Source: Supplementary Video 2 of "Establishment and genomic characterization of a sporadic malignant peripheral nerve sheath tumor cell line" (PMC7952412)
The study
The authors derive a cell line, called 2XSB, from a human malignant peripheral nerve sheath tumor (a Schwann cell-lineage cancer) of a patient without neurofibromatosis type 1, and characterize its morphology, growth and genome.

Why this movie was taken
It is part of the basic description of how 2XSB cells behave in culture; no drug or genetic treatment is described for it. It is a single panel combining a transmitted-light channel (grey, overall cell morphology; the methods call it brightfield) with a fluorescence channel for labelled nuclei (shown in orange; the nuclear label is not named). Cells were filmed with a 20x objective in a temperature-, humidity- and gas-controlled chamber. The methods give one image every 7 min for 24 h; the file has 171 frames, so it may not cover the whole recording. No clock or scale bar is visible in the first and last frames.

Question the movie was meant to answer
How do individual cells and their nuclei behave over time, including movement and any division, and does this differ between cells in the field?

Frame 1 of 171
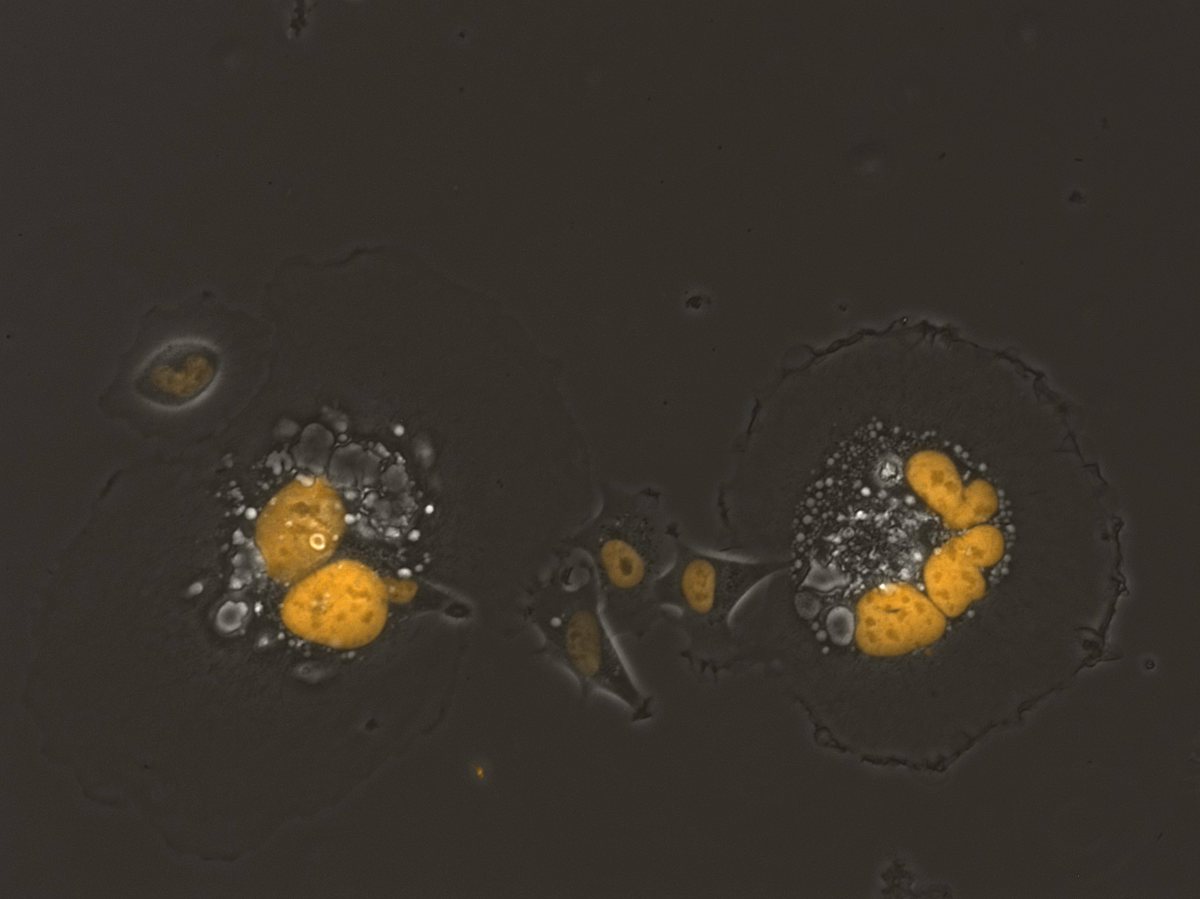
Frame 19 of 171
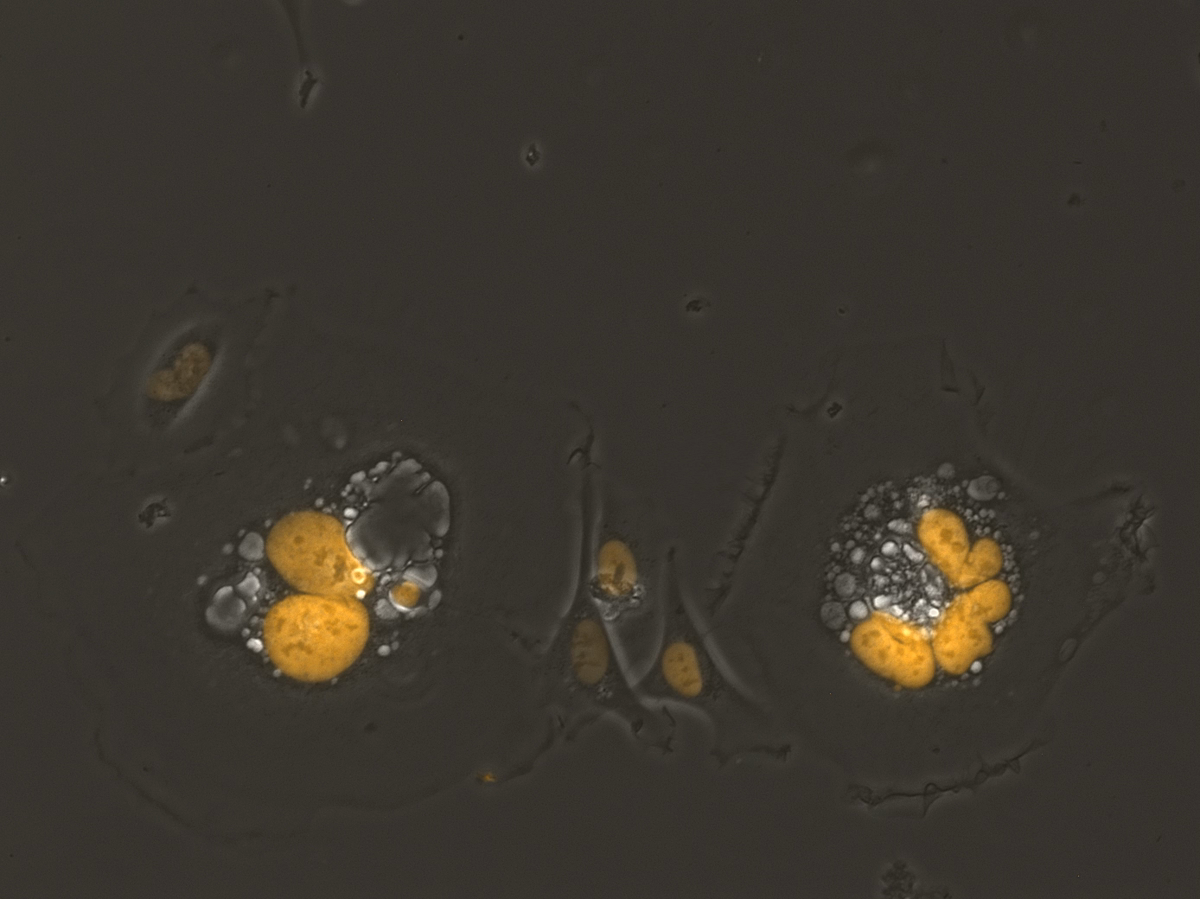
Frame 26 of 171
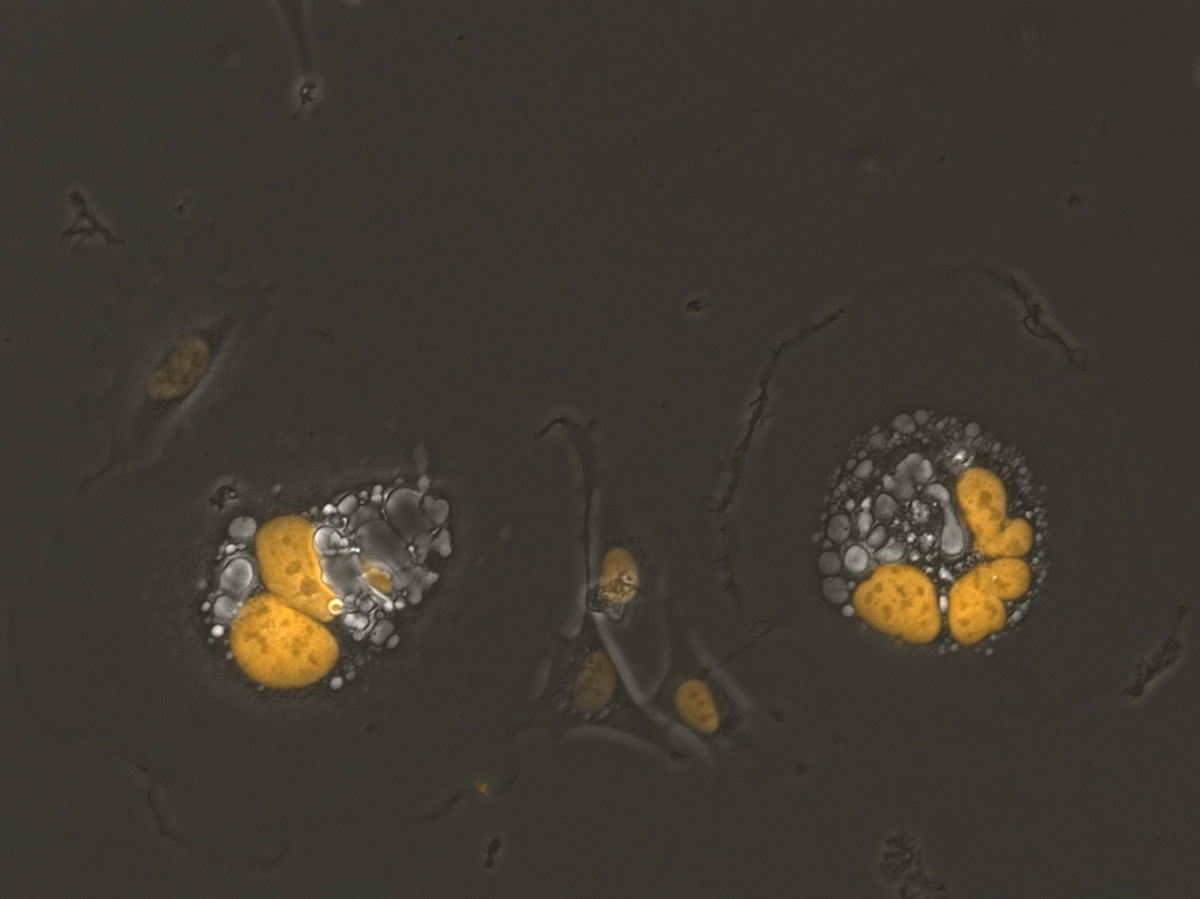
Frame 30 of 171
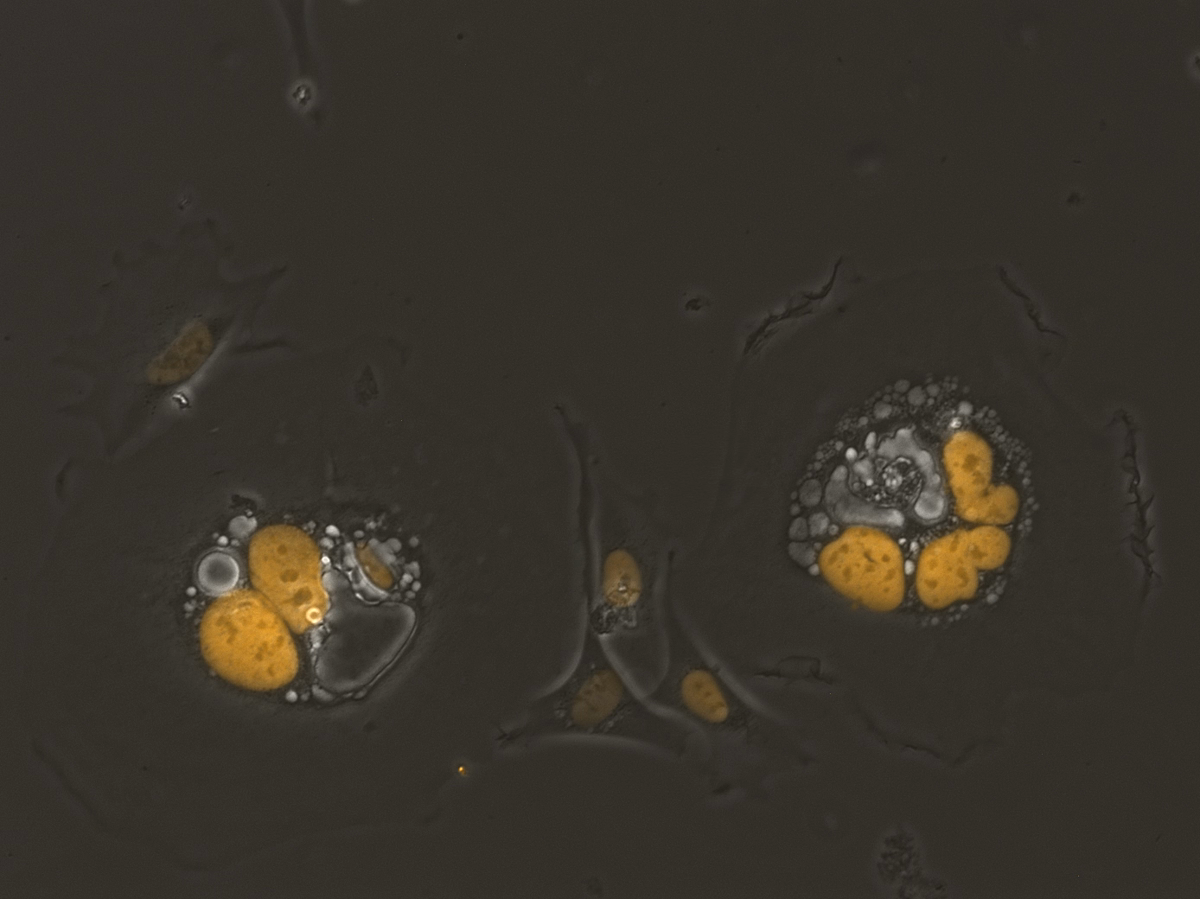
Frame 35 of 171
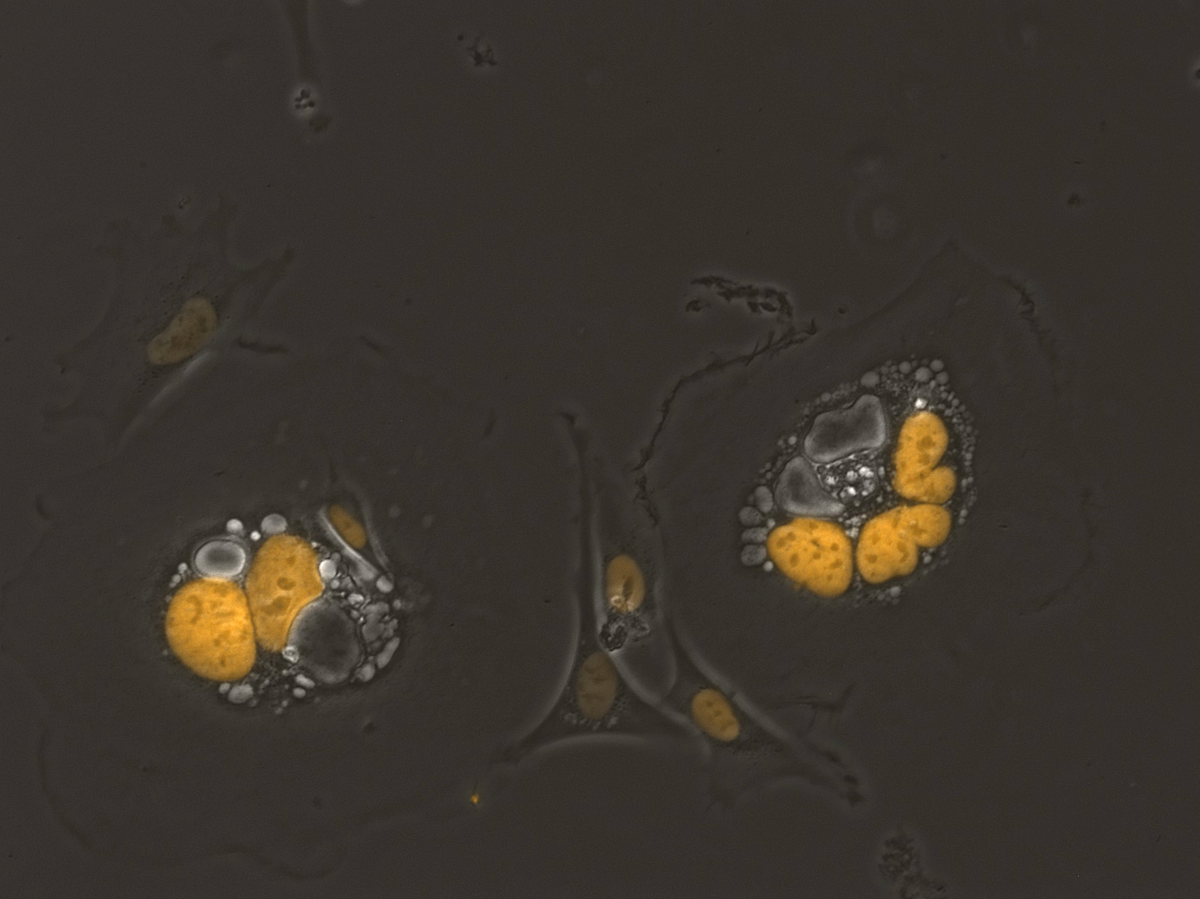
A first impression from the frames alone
Both giants turn their whole nuclear assembly slowly in the same direction (clockwise as displayed). Seen: in the left giant, the brighter nucleus starts below its partner (frames 1-26). It is at the left by 35-54, upper left by 57-64, on top by 69-83, upper right by 94-100 and at the right by 105-127. By eye this is roughly three quarters of a turn with no clear reversal, then a near stall to frame 171. In the right giant, the single large unlobed nucleus goes from the bottom of the arc (1) to the lower left (30-43), left (57-64) and upper left (73-171). This turns the arc by well over a right angle, also clockwise, mostly before about frame 94. The notes record separate turns but not one persistent, shared direction. Known: adherent cells can show handed swirling of actin, and nuclei can rotate through dynein and microtubules. Inference: a handed actin or microtubule flow in the giants' broad lamellae may carry nuclei, vacuoles and center together. If so, multinucleate giants would report cell chirality unusually clearly, because their nuclei act as built-in markers. Two cells can share a direction by chance, and the file could be mirrored.

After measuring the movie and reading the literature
Four giant tumour cells turn their nuclei clockwise
In all four giant nerve-sheath tumour cells that could be tracked, across three movies, the nucleus or nuclei and nearby vacuoles turned clockwise on screen for hours, while eight smaller neighbours split evenly between the two directions; four cells are too few to prove a fixed handedness.

The tests that would settle handedness could not be run: many more giants, a known image orientation, labelled actin, and inhibitors. What follows rests on four giants.

The first reader saw the nuclei of two giant cells turn slowly clockwise. Tracking confirms it. In the left giant the line joining its two nuclei turns 278 degrees, then stalls, never falling more than 9 degrees back. Their brightness difference keeps its sign in every sampled frame, so they did not swap. In the right giant the arc of nuclei turns about 150 degrees, mostly before frame 82, while also changing shape. Vesicles turn the same way, by 250 and 132 degrees. The group is not rigid: the brighter left nucleus spins 660-700 degrees about its own centre while its partner keeps pace with the pair.

The paper's other movies add two giants. The trinucleate one in Video 3 turns 333 degrees clockwise without measurable reversal. The single nucleus in Video 1 makes over two clockwise turns, outrunning its vesicle ring, which makes just over one. So 4 of 4 tracked giants agree. Eight smaller cells split 4:4 by net turn, several swinging back and forth; most were scored by the nuclear long axis, a weaker measure. A rotating stage is excluded and drift is small. If every frame is 7 min, the trinucleate cell averages about 17 degrees per hour.

Rotation is seen; its cause is not. The best-supported reading is intrinsic chirality of the cytoskeleton. Isolated round Caco-2 cells turn nucleus and cytoplasm clockwise from above, attributed to a dorsal actomyosin ring. Here that mechanism is borrowed. The proposed carrier, a handed flow in the lamella, is not supported: rotation is strongest near the vesicles and fades outward in the two giants measured, with poor matching there.

Chance is the main rival: four of four gives p = 0.125, and only two giants are independent of the movie that raised the idea. A small cell slipping from under or beside the left giant accompanies its fastest burst, but turning precedes and outlasts it. Steering may explain part of the right giant; the left giant's path curves the opposite way to its nuclei. A mirrored file would rename the direction only.

The passages, figures and supplement I read in the source paper do not mention rotation, and I found no report in giant tumour cells. One-handed nuclear rotation itself is known; the setting is new. Scoring about twenty further giants would test the bias.

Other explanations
1) Persistent rotation without fixed handedness, agreeing by chance: for, p = 0.125 and smaller cells split 4:4; against, 4 of 4 giants with almost no reversal. About 35%.
2) Push by a neighbour: for, the left giant's fastest burst (f28-35) coincides with a small cell slipping from under or beside it; against, turning precedes and outlasts it, and no such burst marks the other curves. A contributor in 1 of 4 giants; under 5% as the whole cause.
3) Steering, the nuclei re-orienting behind a changing front: for, the right giant's arc often lies on its trailing side (by eye, not measured); against, the left pair's path curves CCW on screen (a check plot) while its nuclei turn CW, and the Video 1 nucleus makes over two turns. About 5% overall, perhaps 20% for the right giant.
4) Tracking, identity or stage artefact: excluded by; neighbours in the same fields turn otherwise. Under 1%.
5) Microtubule/dynein nuclear rotation: not testable. Unequal spin of the two left nuclei and the Video 1 nucleus outrunning its vesicles leave room for a second drive or for rolling against neighbours.
6) Mirrored file: would rename the direction, not remove the agreement, if all three files share the optics.

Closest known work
Nearest, opened as passages: PMC12387757, Caco-2. Same: single, round-spread carcinoma-line cells, nucleus and cytoplasm turn together, persistently, in one direction (CW from the dorsal side, none CCW), with actomyosin tested. Differs: epithelial and non-migrating; here a nerve-sheath sarcoma line, giant and partly multinucleate, migrating, n = 4, view side unknown. It also cites zebrafish melanophores (CCW from below, so CW from above), human foreskin fibroblasts (CCW) and MDCK in 3D (either direction); those primary papers were not opened.
PMC2669054 (passages opened): live imaging of multinucleated myxofibrosarcoma cells; no passage on rotation returned.
Not opened, search results only: PMC9922260, PMC6432717, PMC10942803, PMC6237597.
What is left as new: the setting (giant and multinucleate sarcoma cells) and unequal spin of two nuclei in one cell. My searches found no report of either, but they cover only titles and abstracts of open papers.

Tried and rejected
Nearest-neighbour tracking lost nuclei after about 20 frames; a three-seed tracker lost a right-giant nucleus (right-giant numbers discarded); replaced by a shift-corrected four-lobe tracker. A check gave no output and was rerun. Lobe centroids of the fused bilobed Video 3 nucleus were noisy, so long-axis orientation was added. Lamella flow was unreliable and finished for only two giants. The lower-right giant of Video 3 was not scored: it rounds, breaks up and leaves the field, so 4 of 4 means trackable spread giants. The upper-left small cell of the main movie was lost.

